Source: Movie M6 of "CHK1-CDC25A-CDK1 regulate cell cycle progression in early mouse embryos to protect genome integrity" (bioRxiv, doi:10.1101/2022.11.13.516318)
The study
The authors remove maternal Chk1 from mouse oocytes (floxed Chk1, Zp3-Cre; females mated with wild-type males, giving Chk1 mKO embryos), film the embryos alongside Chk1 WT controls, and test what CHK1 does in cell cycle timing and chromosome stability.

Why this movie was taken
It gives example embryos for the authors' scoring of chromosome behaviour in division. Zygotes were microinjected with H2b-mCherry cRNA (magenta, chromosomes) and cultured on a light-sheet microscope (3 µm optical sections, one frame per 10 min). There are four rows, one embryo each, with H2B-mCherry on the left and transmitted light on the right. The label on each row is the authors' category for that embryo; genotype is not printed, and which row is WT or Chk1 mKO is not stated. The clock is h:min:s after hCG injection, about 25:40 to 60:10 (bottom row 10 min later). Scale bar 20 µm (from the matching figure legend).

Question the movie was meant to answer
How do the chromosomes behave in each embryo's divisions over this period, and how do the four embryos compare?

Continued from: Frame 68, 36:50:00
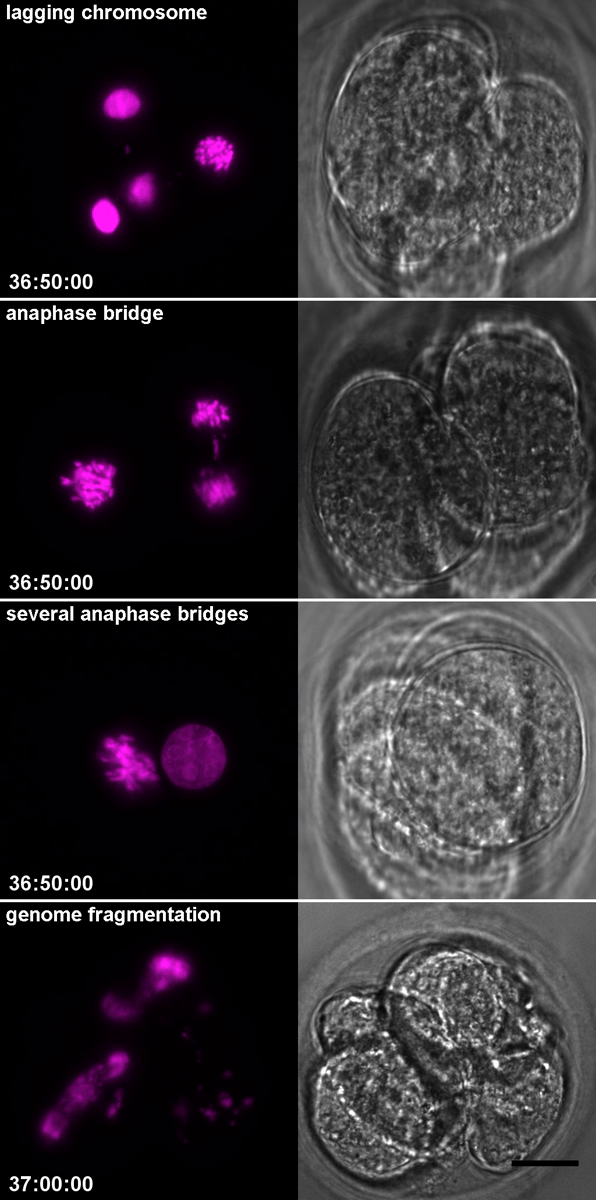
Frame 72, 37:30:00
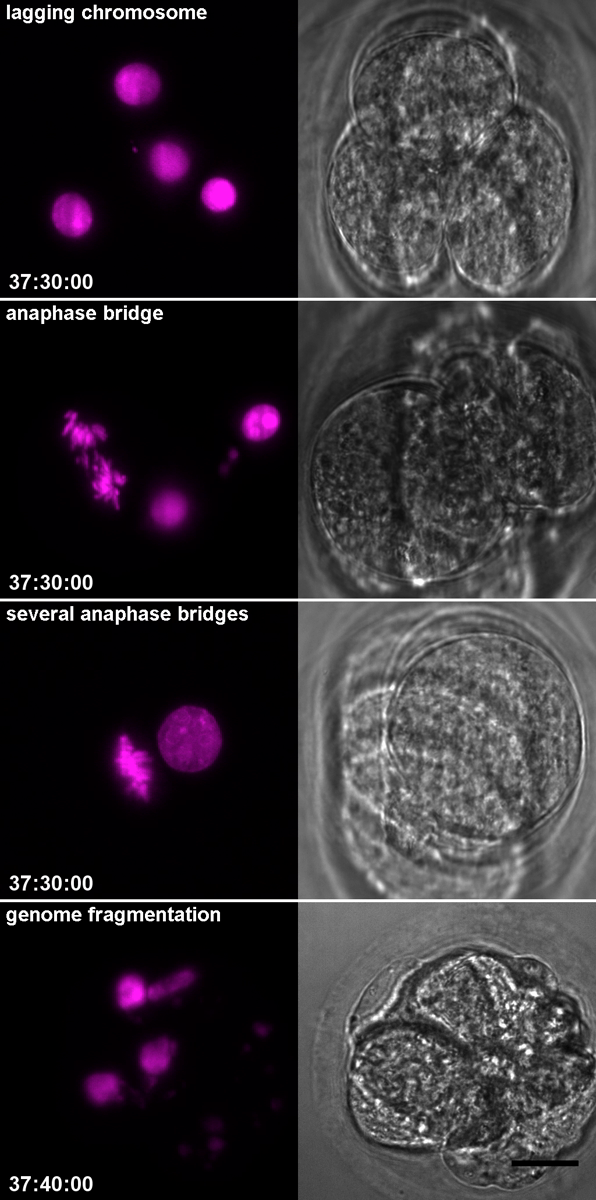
Mitotic exit now seals the segregation errors into the next interphase. In "lagging chromosome", all four main sets round into nuclei by 37:30, but a small H2B-positive body remains outside them, likely to become a micronucleus.

In the "anaphase bridge" blastomere that divided first, the bridge thins to a thread at 37:00 and loses its visible link to one set by 37:10. Its remnant trails from the other set, then shortens into small beads beside the reforming nucleus, as expected if stretched DNA breaks and recoils, although a fine connection could be invisible. Its sister starts anaphase at about 37:10, yet chromatin still joins the two sets 20 minutes later, suggesting many unresolved links.

"Genome fragmentation" pulls its dumbbells into rounded masses, one still trailing a rod. Scattered pieces persist among irregularly divided cells, so genome content is probably unequal.

"Several anaphase bridges" congresses one blastomere's chromosomes into a plate by 37:10 and holds it there, while its sister nucleus remains intact. No bridge has appeared yet.

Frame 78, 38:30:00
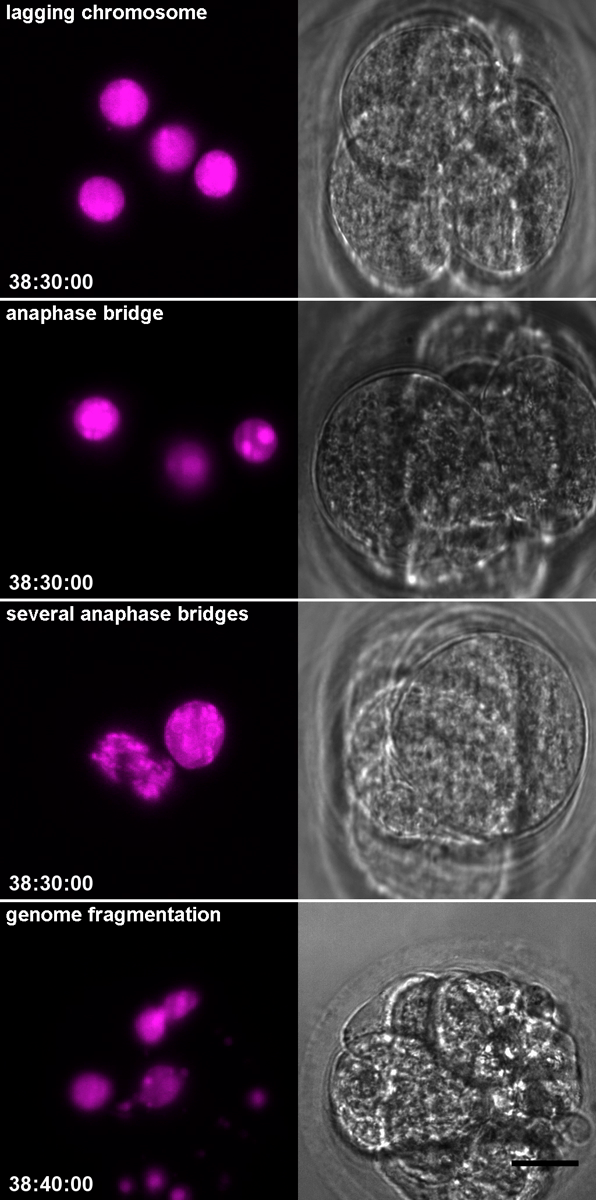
The "several anaphase bridges" embryo now shows its labelled defect: after holding a plate for about 70 minutes, one blastomere starts parting its sisters by 38:30, with several chromatin strands spanning the gap. Many loci are probably still under-replicated or entangled. Its sister nucleus stays enclosed and keeps the same fine texture, so it remains in interphase although the two share a cytoplasmic history.

In "anaphase bridge", the later blastomere fails to segregate. Its two connected groups draw back together from 37:40, fuse by 38:00 and round into one nucleus by 38:20, without an evident furrow. The apparent anaphase noted earlier was therefore abortive, or perhaps chromosomes scattered before anaphase. Mitotic exit probably left a doubled genome in one cell. The beads beside its neighbour's nucleus close in and disappear, either reincorporated or hidden.

In "lagging chromosome", the nuclei swell while the small body stays outside them, now dim and pressed against the edge of one nucleus. An hour or more outside favours a micronucleus over recapture. In "genome fragmentation", the rod shortens and stray pieces persist as small rounded bodies, probably micronuclei.

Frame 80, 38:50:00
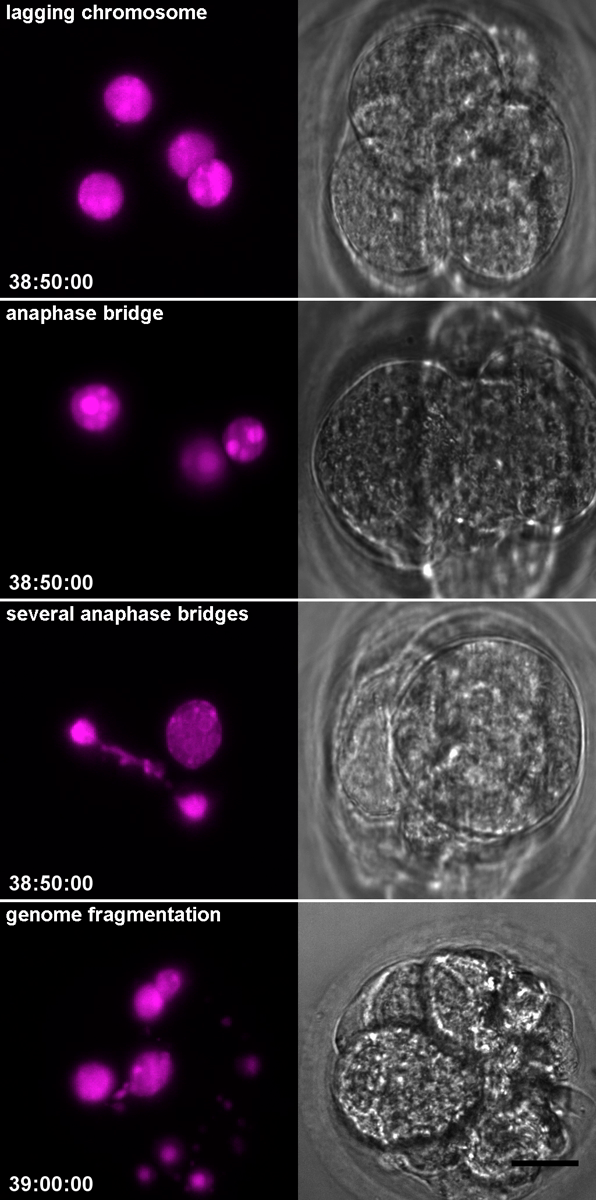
The "several anaphase bridges" blastomere pulls its chromosome sets apart without resolving the DNA between them. Within ten minutes of the first parting, the sets are about 40 µm apart and tightening into compact masses, so the spindle is working while the links hold. By 38:50 the several strands have drawn into one thin, beaded trail that fades near one set. Stretched, under-replicated or entangled DNA is probably thinning or breaking there, though a fine thread could be invisible. Overlapping cells hide whether a furrow is closing on it. Its sister nucleus stays enclosed in interphase.

In "genome fragmentation", the chromatin rod rounds into a smaller body against its parent nucleus, as expected if envelope forms around it. Two other masses, sisters of the dumbbell division, stay joined by a thin beaded strand, probably a chromatin bridge that outlived mitosis, and stray pieces persist. One "anaphase bridge" nucleus now shows several bright bodies, probably as it swells and nucleolar precursor bodies reassemble. The "lagging chromosome" nuclei remain in interphase.

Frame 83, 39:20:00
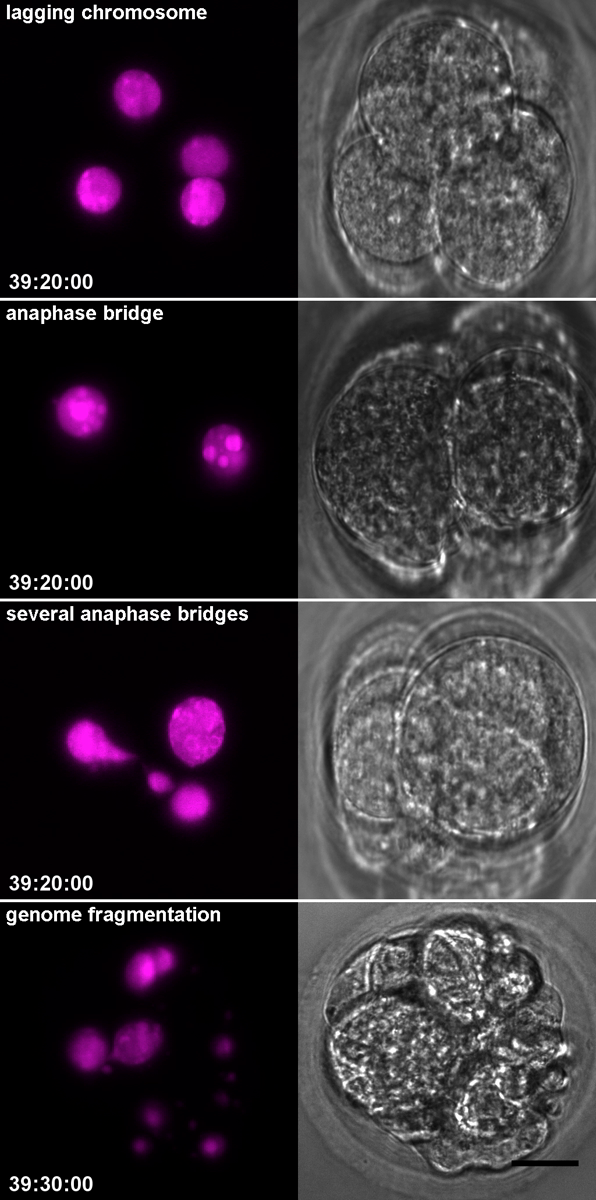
The bridged blastomere in "several anaphase bridges" leaves mitosis with its chromatin link failing. The two main masses round up and swell from about 8 to 12 µm, as expected when envelopes reform and chromatin decondenses, and the outline of a smaller cell is now distinct on the far side of the bridge, so cleavage has probably closed on it. The beaded trail persists at 39:00, then draws back by 39:10 into a tapered tail on one nucleus and a separate body beside the other. The facing points suggest tension in stretched DNA that snapped and recoiled, although a thread too thin to detect could remain. The separate body is a candidate micronucleus, and the nuclei probably inherit unequal DNA. The undivided sister blastomere stays in interphase.

In "genome fragmentation", the beaded strand between two sister nuclei dims but still links them, while other small bodies persist; this bridge has therefore lasted more than an hour into interphase. In "anaphase bridge", two nuclei come to overlap as the blastomeres shift, which is not evidence of fusion. The "lagging chromosome" nuclei remain in interphase.

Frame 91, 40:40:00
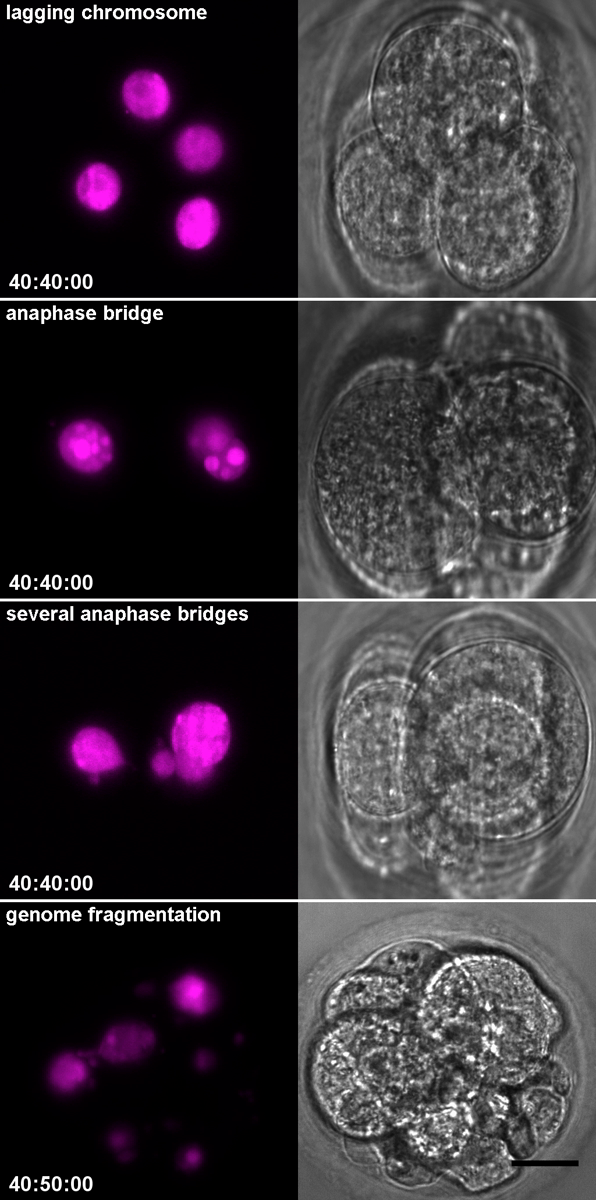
All four embryos stay in interphase and rebuild their nuclei. In "several anaphase bridges", the left-behind body swells from about 6 to 8 µm while remaining outside the main nuclei. This strengthens the micronucleus reading, because enclosed chromatin can import protein and decondense. Its neighbour on the far side of the broken bridge also swells, and its long tail shortens to a point with a small bud, probably as residual bridge DNA is drawn in and wrapped by envelope. The undivided sister nucleus stays smooth-edged in interphase.

In "genome fragmentation", the beaded strand keeps joining the two neighbouring nuclei, more than three hours after cleavage, and one of them is drawn to a point where it attaches. The bridge is probably still under tension, unlike the one that snapped in the embryo above. The upper nucleus and its companion come to overlap by 40:40 as the cells shift, so fusion is unproven.

The overlapping nuclei in "anaphase bridge" partly separate again, supporting projection rather than fusion. The four "lagging chromosome" nuclei remain intact, with the small body no longer distinguishable from the upper nucleus.

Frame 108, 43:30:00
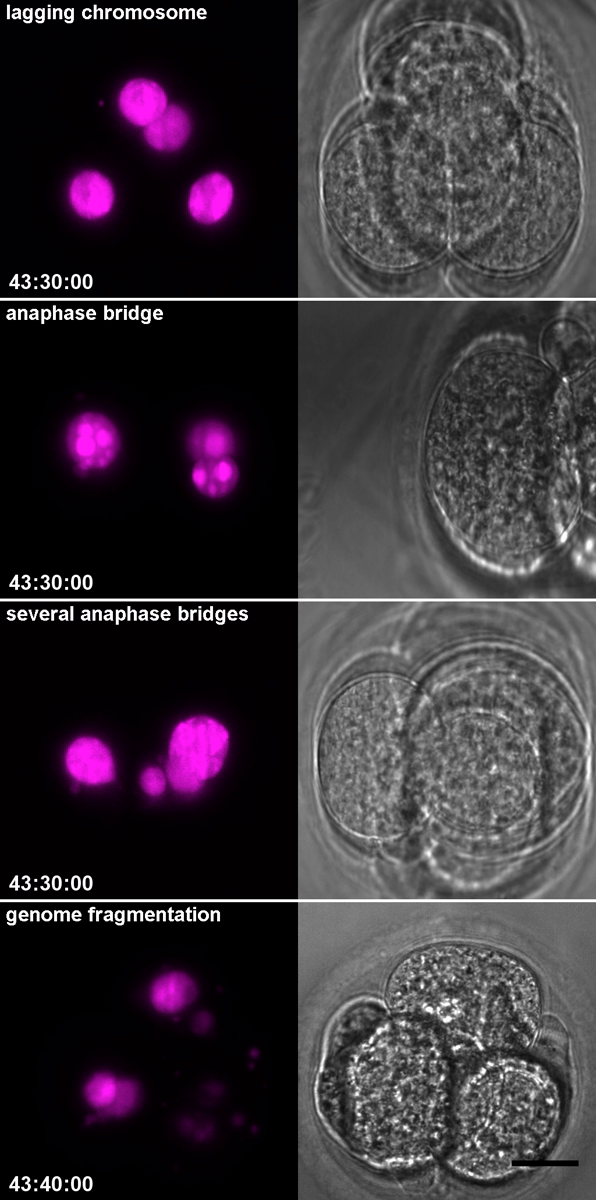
All four embryos stay in the interphase after their early divisions, so entry into another mitosis has not followed at once. The "lagging chromosome" nuclei have stayed intact about 6.5 hours since separation, already as long as that embryo's shortened two-cell interphase. From 41:50 a dim body, at most about 2 µm across, stands clear of the upper nucleus it was last seen beside. It is probably the same stray chromatin, now a micronucleus that imports little. Its blastomeres shift into a more compact, probably tetrahedral packing. In "several anaphase bridges", the undivided blastomere has held one interphase nucleus for 14 hours, while the micronucleus persists and the tailed nucleus rounds up, probably because its envelope reshapes around recoiled bridge DNA.

In "anaphase bridge", the nucleus of the blastomere that failed to divide has grown larger than its neighbours, as expected of a doubled genome, although an undivided cell also has more protein to import. A faint speck lies beside it.

"Genome fragmentation" loses its irregular, blebbed outline by about 42:40 and shows mainly three smooth cells by 43:40. Cortical relaxation, rotation or reabsorption of fragments could explain this. Its neighbouring nuclei separate at 41:50 and overlap again later, so they have not fused. Small bodies persist, mostly dimmer than the main nuclei, as expected if micronuclei contain little DNA or import poorly, though depth also contributes.

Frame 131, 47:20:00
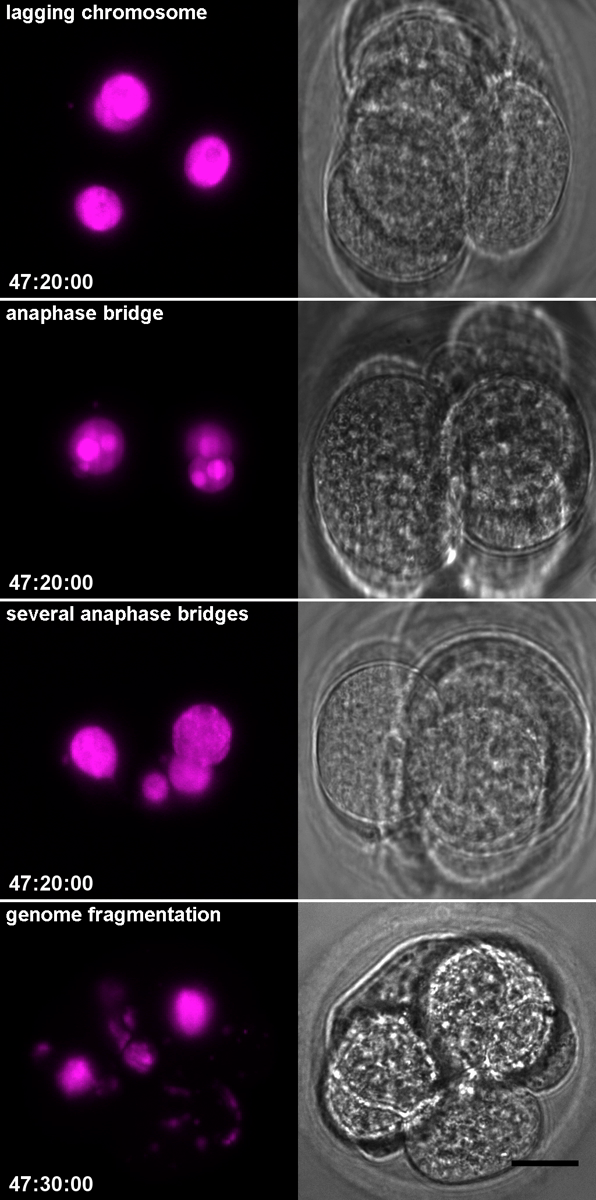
The "genome fragmentation" embryo loses control of its DNA again, one blastomere at a time. Around 45:10–45:30 the small round bodies in one blastomere give way to irregular streaks, which form an arc at about 46:10 and a thread roughly 15 µm long by 46:50. One of two formerly overlapping nuclei moves clear of its neighbour with a beaded tail, is drawn into a ragged rod about 25 µm long at 47:10–47:20, and by 47:30 has broken into granular clumps. The neighbour also stretches, to about 20 µm by 47:00, but rounds up again; only the upper nucleus stays compact. This repeats the stretching and break-up of the second mitosis, so individual cells are probably entering another mitotic-like state at different times, with microtubules pulling on unresolved chromatin. Rupturing micronuclear envelopes or early cell death could contribute. No new furrow is evident.

The other embryos stay in interphase. "Lagging chromosome" appears to lose a nucleus only because two line up, and its dim micronucleus persists. In "anaphase bridge", fewer, larger bright bodies suggest coalescing nucleolar precursor bodies, unless rotation hides some, and a bud projects from the nucleus of the undivided blastomere. "Several anaphase bridges" keeps its micronucleus, and its undivided blastomere has now spent about 18 hours without mitosis.

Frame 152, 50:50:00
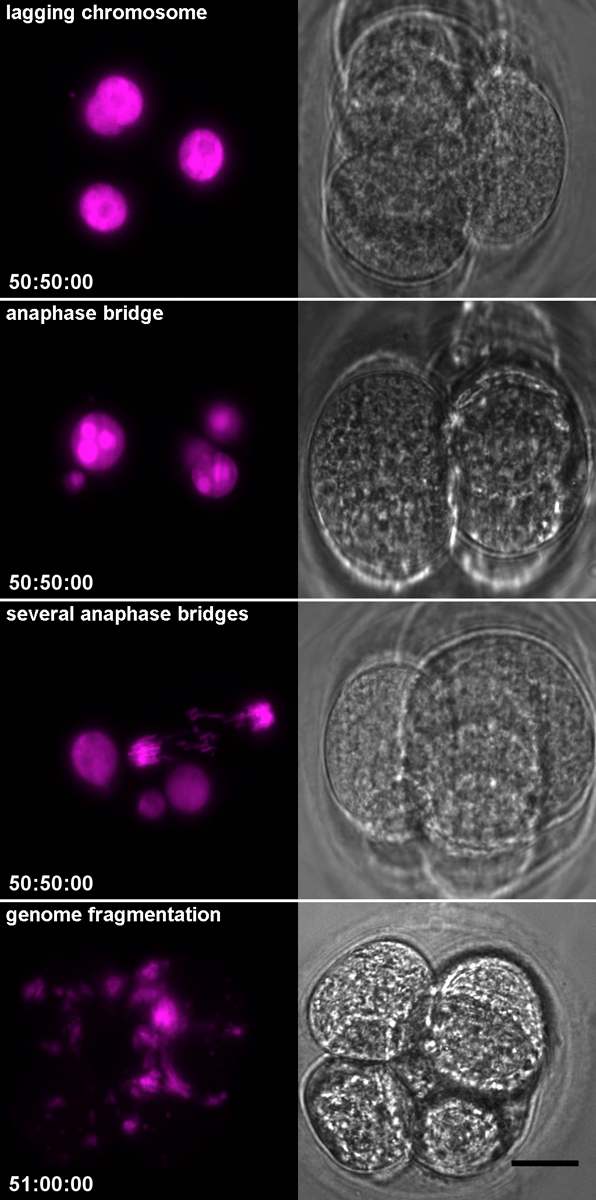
The undivided blastomere of "several anaphase bridges" finally enters its second mitosis, roughly 20 hours after first anaphase. Its nucleus turns coarsely granular at 49:40, chromosomes are free by 49:50, and they gather into a plate by 50:20–50:40. By 50:50 the two sets lie nearly 40 µm apart with broken-looking threads between them. Even this near-normal interphase length did not yield separable sisters, so DNA is probably still under-replicated or entangled, and waiting longer did not repair it. Its neighbours' nuclei and micronucleus stay intact, so mitotic entry remains local to each cell.

In "anaphase bridge", one nucleus loses its bright bodies at 47:50 and becomes an irregular clump by 48:00, about 11 hours after its own anaphase, so a third-round mitosis has probably begun. The clump shifts inside the cell, spreads at 49:10 and draws out with a strand trailing behind it at 49:20–49:30. Two dim masses lie apart by 49:50 and round up from 50:20, so these sisters too were probably linked. A small body separates from the undivided blastomere's nucleus from 48:00 and is a likely micronucleus.

In "genome fragmentation", the remaining large nuclei lose their shape, stretching by 49:10 and breaking into clumps and strands across the embryo by 51:00. Several cells are probably in another mitotic-like state, now with more rounded cells visible, through cleavage, fragmentation or rotation. "Lagging chromosome" stays in interphase.

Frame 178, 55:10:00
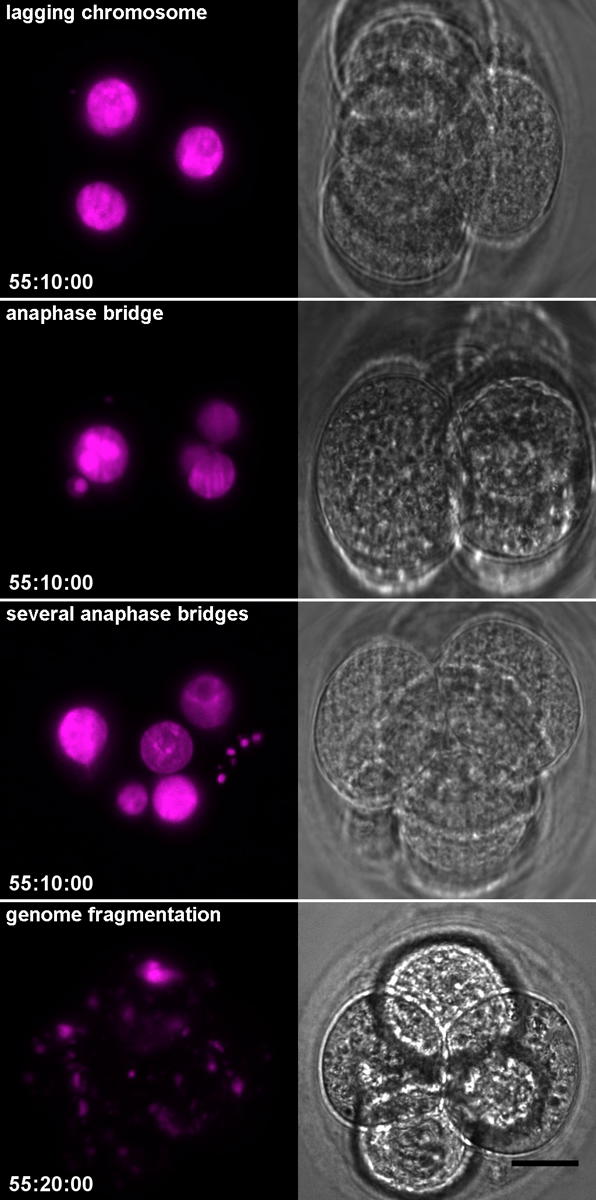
The late-dividing blastomere of "several anaphase bridges" leaves mitosis and strands DNA outside its daughter nuclei. By 51:30 both chromosome sets have become round nuclei in an embryo that now outlines about four cells. The broken threads have collapsed into a few compact bodies, which persist as a row of four or five beads through 55:10. These are probably micronuclei made from snapped bridge DNA. Unlike the older, larger micronucleus, they barely swell, perhaps because they contain little chromatin or import poorly. The new nuclei expand slightly, with foci around dark voids, as expected when nucleolar precursor bodies reassemble.

"Genome fragmentation" rebuilds no clear nuclei in over four hours: its chromatin disperses into dimmer specks plus one clump, while its rounded cells rearrange. Persistent mitotic-like collapse or early death could explain this, although the cell outlines remain intact.

In "anaphase bridge", the upper dim mass rounds into a nucleus, strengthening the third-round reading, and the likely micronucleus persists. "Lagging chromosome" stays in interphase, over 18 hours after division; two of its nuclei probably overlap completely.

